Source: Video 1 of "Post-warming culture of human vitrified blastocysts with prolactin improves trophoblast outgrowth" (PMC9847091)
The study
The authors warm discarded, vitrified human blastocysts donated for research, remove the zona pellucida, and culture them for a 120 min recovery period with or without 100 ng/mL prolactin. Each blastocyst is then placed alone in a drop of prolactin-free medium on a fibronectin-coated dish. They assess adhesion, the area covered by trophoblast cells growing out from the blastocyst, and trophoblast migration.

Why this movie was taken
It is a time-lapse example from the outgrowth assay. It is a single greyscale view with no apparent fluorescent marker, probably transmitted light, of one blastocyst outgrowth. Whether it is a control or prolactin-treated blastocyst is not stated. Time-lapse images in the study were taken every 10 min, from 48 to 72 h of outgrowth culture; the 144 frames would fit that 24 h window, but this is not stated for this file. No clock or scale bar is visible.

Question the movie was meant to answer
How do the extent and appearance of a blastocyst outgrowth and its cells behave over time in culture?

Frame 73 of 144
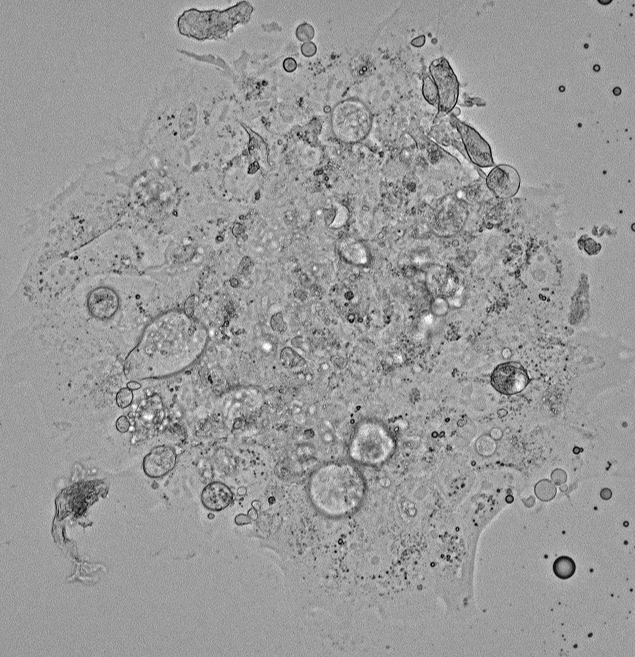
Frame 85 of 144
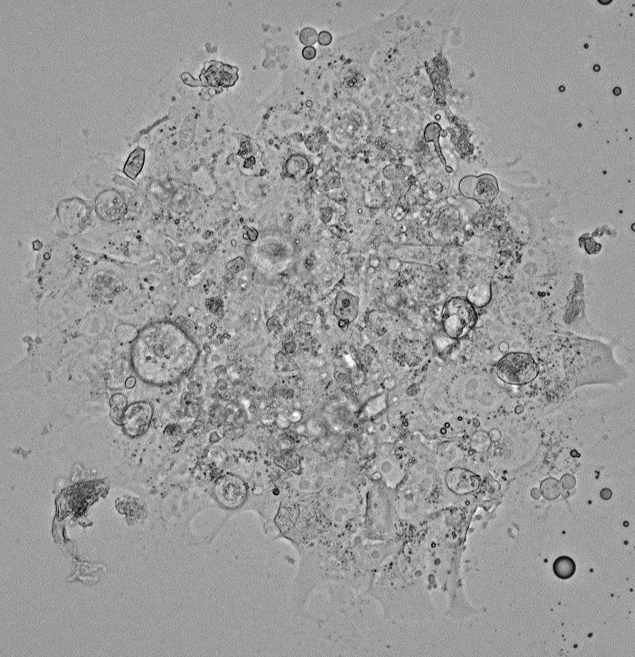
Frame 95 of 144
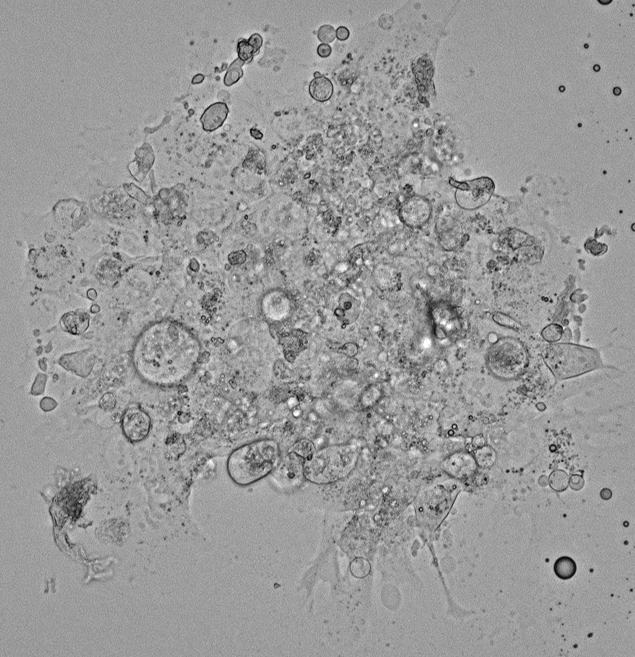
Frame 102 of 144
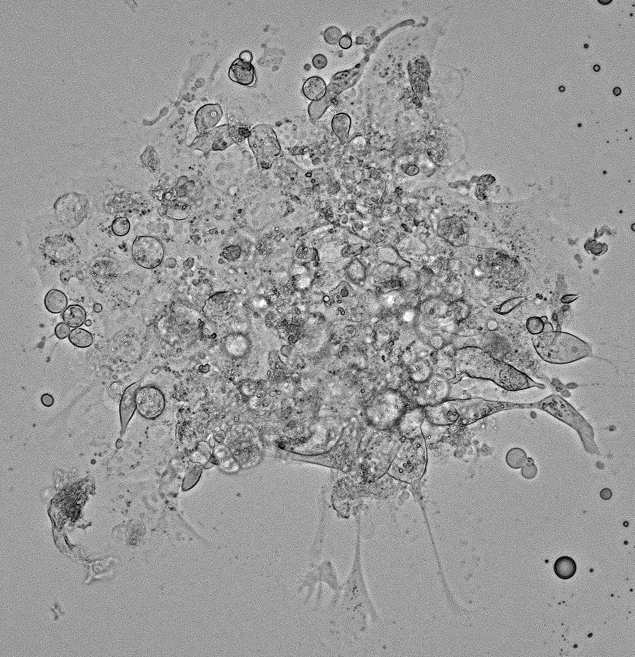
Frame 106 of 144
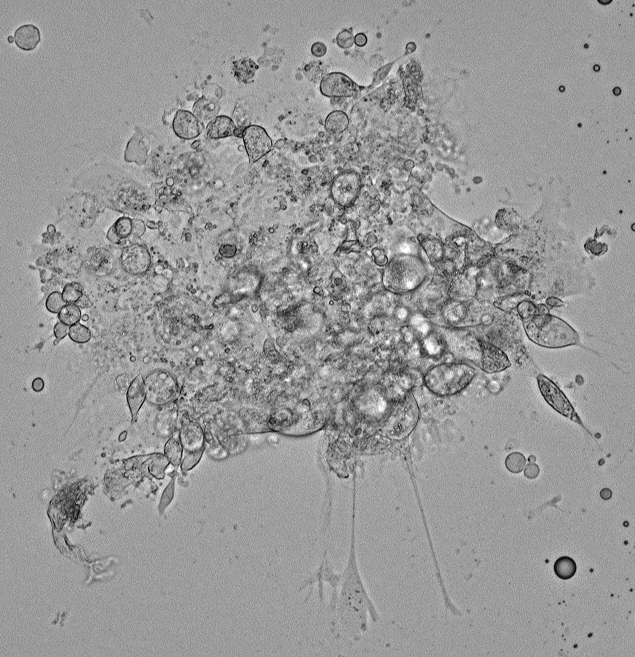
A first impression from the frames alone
Large spheres inflate in the sheet and end in two ways: gone without wreckage, or leaving a granule disc. Seen: a pair of large spheres in the lower centre is present by 66-74 and gone by 78, leaving continuous sheet. Another sharp sphere in the upper centre at 82 fades by 86. The left-flank teardrop (by 66) rounds up, persists to about 99 and then loses its rim, leaving granules in place. Known: trophectoderm pumps fluid vectorially and pumping epithelia can form domes. Inference: some spheres may be fluid blisters, so the flattened outgrowth may keep blastocoel-like transport. Others may be swollen cells that ruptured. Respreading of rounded cells is an alternative for the first class.

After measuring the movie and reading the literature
Rounded embryo cells swell, then lose their edge
In one human embryo outgrowth that is breaking down, six traced spheres each began as a cell pulling in or blebbing, four of the six then widened slowly, and all lost their sharp edge, which looks more like cells dying than like fluid blisters, although no test of cell death was possible.

No death marker, membrane dye, z-stack or second movie exists, so the cause of what follows is inferred. The observations come from six traced spheres and one judged by eye, in one embryo of unstated treatment.

The first reader saw spheres inflate in a trophoblast sheet and end in two ways, and suggested that some were fluid blisters made by leftover blastocoel-type pumping. The spheres are real. Their beginnings do not look like blisters. In 6 of 6 traced spheres a cell first pulls in its edge or blebs; blebs are plain in four. The large lower sphere, A, shrinks in outline by about 40% while it rounds, though part of that overlaps a small neighbour becoming distinct. A dome would start by lifting and expanding.

Part of 'inflate' survives. Four of six (A, B, C, F) widen by 21-38% in area before their rims go. I tested whether blur could mimic this. The inner edge of the rim also encloses more area in all four, by 14-34%, whereas blur alone would shrink it. But the rims of A, C and F also fade or broaden, so rising or defocus may contribute; only B keeps a steady rim. D and G do not widen, so swelling is not a general rule.

The two endings do not separate cleanly. Granules, a disc or a ring remain in 5 of 7. D, listed as vanishing cleanly, leaves a dark patch. A alone leaves no obvious debris; F is unclear. A template search finds no in-focus copy of A in the next frames, but it could have risen out of focus.

The best account, at about 70%, is cell death: detachment, blebbing, rounding, sometimes swelling, then loss of the membrane edge. G shows it most plainly: blebs at 57-60, a steady ball to 75, rim gone at 76 and a granule disc still there at 80. The main rival is live cells flattening again, strongest for D and E, whose outlines broaden as they fade. Ion pumping was not tested; a blister is unlikely, and only A leaves room for one.

The paper captions this file 'Degeneration of blastocyst outgrowth' and proposes apoptosis resistance; none of its three figures or its supplements shows the individual spheres. The nearest study opened finds Annexin V-positive outer trophoblast cells in similar outgrowths, and swelling before permeabilisation is known in fibroblasts. What remains new is a description of single-cell timing in one degenerating outgrowth. It says nothing about prolactin.

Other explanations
1. Live cells that respread: about 15% overall, about 35% for D and E. For: D is round about 4-5 frames; D and E broaden as they fade; flat outlines follow at D and B. Against: granules stay as a disc in G; no spread daughter with a nucleus was followed. No respreading test was possible without a marker.
2. Sphere A floated away or rose out of focus: about 30% for A only. For: no debris, one-frame loss, rim widening from 4.5 to 6 px. Against: no matching in-focus sphere in frames 78-82; but it could have left the focal plane or the field.
3. Fluid blister from vectorial transport: about 5%, A at most. For: A is clear, smooth and widens. Against: A comes from a contracting cell outline, and all six traced spheres start by retraction or blebbing. Ion transport was not tested.
4. Focus alone producing the widening: about 10% for A, C and F, about 5% for B. Inner-edge growth in 4 of 4 and flat G over 62-75, while A and B grew, argue against it; rim fading in 3 of 4 argues for a contribution.

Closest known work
Nearest: PMC11039611 (opened). Same >10% definition of degeneration in human blastocyst outgrowths, with Annexin V-positive cells in the outer trophoblast layer. Same: dying trophoblast linked to outgrowth degeneration. Differs: stained endpoints; the passages read give no timed sequence for single cells. What is left as new is only that descriptive sequence in one embryo.
PMC9847091 (source, opened): calls this movie degeneration; no cell-level sequence found.
PMC10657445 (opened): swelling precedes and triggers NINJ1-dependent permeabilisation in regulated necrosis; fibroblasts.
PMC12401683 (opened): blebbing and fragmentation precede secondary-necrotic rupture; macrophages.
PMC12384366 (opened): label-free blebbing in apoptosis, rapid boundary loss in necrosis; HeLa.
PMC10690596 (opened): domes form by fluid peeling a monolayer from its substrate; different origin from these spheres.
PMC3495911 (opened) and PMC9398450 (opened): outgrowth and attachment of human embryos; nothing on such spheres in passages returned.

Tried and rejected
Drift as the cause. Focus alone as the cause of widening: tested by inner and outer rim edges; weakened but not excluded in A, C and F. A floating elsewhere in focus: template search negative, loss out of focus not excluded. First traces of C after 80 and D at 84-85 locked on wrong outlines and were redone. Unreliable and not used: A at 57, B at 76-77, F at 106 and 108-110, G at 68, 72 and 73 in a check (redone in a check, flat). Background bubble K was missed by the tracer. Granule counts at B and C are confounded by debris. Searches for trophoblast domes and trophoblast rupture found no direct match.

